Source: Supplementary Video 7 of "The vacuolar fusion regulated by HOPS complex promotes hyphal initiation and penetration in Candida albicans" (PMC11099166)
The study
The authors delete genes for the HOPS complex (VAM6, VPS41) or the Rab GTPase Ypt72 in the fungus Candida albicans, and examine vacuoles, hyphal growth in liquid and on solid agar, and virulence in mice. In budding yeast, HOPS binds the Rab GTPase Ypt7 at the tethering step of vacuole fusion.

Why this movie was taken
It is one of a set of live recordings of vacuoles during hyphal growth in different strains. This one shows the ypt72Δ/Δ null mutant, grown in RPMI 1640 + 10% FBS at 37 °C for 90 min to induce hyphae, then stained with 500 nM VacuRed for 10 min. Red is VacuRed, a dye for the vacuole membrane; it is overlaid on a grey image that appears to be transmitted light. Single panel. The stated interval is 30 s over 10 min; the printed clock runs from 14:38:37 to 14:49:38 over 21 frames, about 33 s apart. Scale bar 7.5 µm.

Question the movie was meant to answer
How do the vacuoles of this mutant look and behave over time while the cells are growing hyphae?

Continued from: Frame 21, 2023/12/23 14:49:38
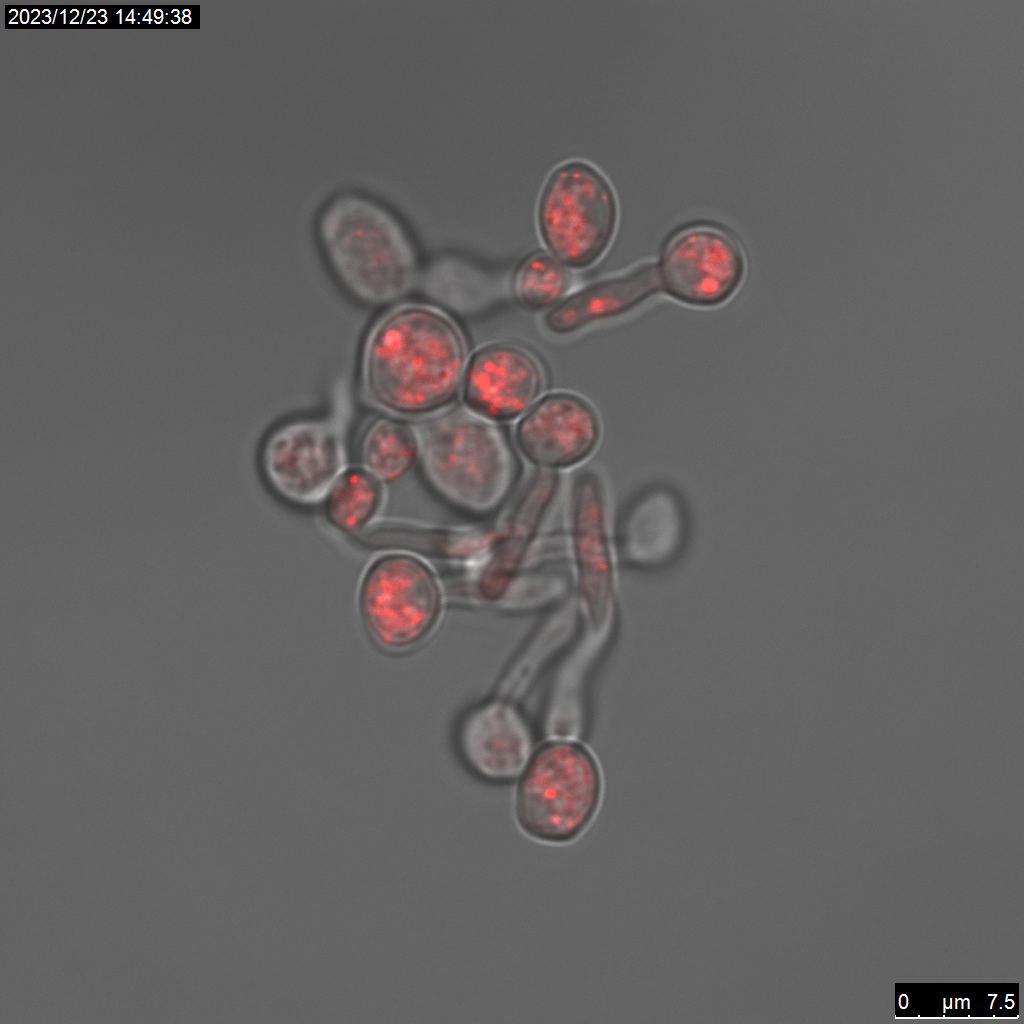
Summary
In hyphae, vacuoles normally enlarge by fusion; by analogy with yeast Ypt7, Ypt72 should recruit HOPS to tether them. In this ypt72Δ/Δ strain, germ tubes were already present at 14:38:37, but VacuRed marked many small dots and clumps in the mothers and separate spots in some tubes. Over 11 min these fragments moved, crowded and dispersed without building a large, smooth vacuole. In the largest mother, two bodies abutted at 14:43:02 and were apart at 14:43:38, and an elongated patch present at 14:45:14 parted at 14:45:48 and closed up again by 14:46:55. The short tube's row of spots drew into one body by 14:46:55, loosened by 14:48:33 and tightened again by 14:49:38, which fits reversible clustering better than completed fusion. A few larger bodies stood out. One of 0.8 to 1.0 µm was present beside the crossing tubes from the first frame until it lost its outline at 14:44:42. One of about 0.8 µm was clear in the short tube's mother from 14:41:21 to the end, with a brief blur at 14:44:42. In the largest mother, a pair read as one oval in the last frame. Focus changes and drift limit tracking, and no tip extension was resolved.

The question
The movie answers the question partly. It shows clearly that vacuoles in the in-focus cells are fragmented, mobile and able to cluster, and that they stay fragmented for 11 min: compare 14:38:37 with 14:49:38. The frames from 14:42:27 to 14:43:38 and from 14:45:14 to 14:46:55 best show contact or clustering without lasting coalescence. The paper's companion recording of a strain with Ypt72 (Yvc1-GFP, same induction and dye, Supplementary Video 2) gives the contrast: smooth rings up to about 3 µm across, and one double vacuole that becomes a single ring with a bright membrane patch within about 5 min. The vam6Δ/Δ and vps41Δ/Δ recordings look fragmented like this one, which fits a shared Ypt72–HOPS pathway. The movie does not show how vacuoles behave during measurable elongation. The in-focus tube in the Ypt72-containing recording did not measurably extend either, so lack of growth here should not be blamed on the mutation. Nor can the movie separate failed tethering from failed later fusion or excess fission, or prove that individual mergers never occur. In the companion recording VacuRed also came to label compartments lacking Yvc1-GFP, so some dots here may not be vacuoles. A complemented strain is still needed.

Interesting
First, a rounded body persists in the short tube's mother from 14:41:21 while its neighbours rearrange. It could be a product of Ypt72-independent fusion, an older vacuole, or a tight cluster. Much of its signal is saturated, so its filled look cannot rule out a ring. I am fairly sure it persists and unsure what it is. Unsaturated fast z-stacks with a lumen dye and a tagged membrane protein, or electron tomography, would tell.

Second, two bodies lying side by side in the largest mother at 14:49:05 appear as one oval, about 1.4 by 0.8 µm, at 14:49:38. This could be slow residual fusion, but my confidence is low, because bodies in that cell abut and part repeatedly and a refractile granule overlaps them. Longer 3D recording and content mixing by photoconversion would test it.

Third, vacuolar spots lie well inside tubes, and the short tube's spots shuffle without net progress toward the tip. Vacuole entry into hyphae may therefore not require Ypt72. I am moderately sure of the position and unsure about transport. Particle tracking in 3D with actin or microtubule inhibitors, and a septum marker, would test this.

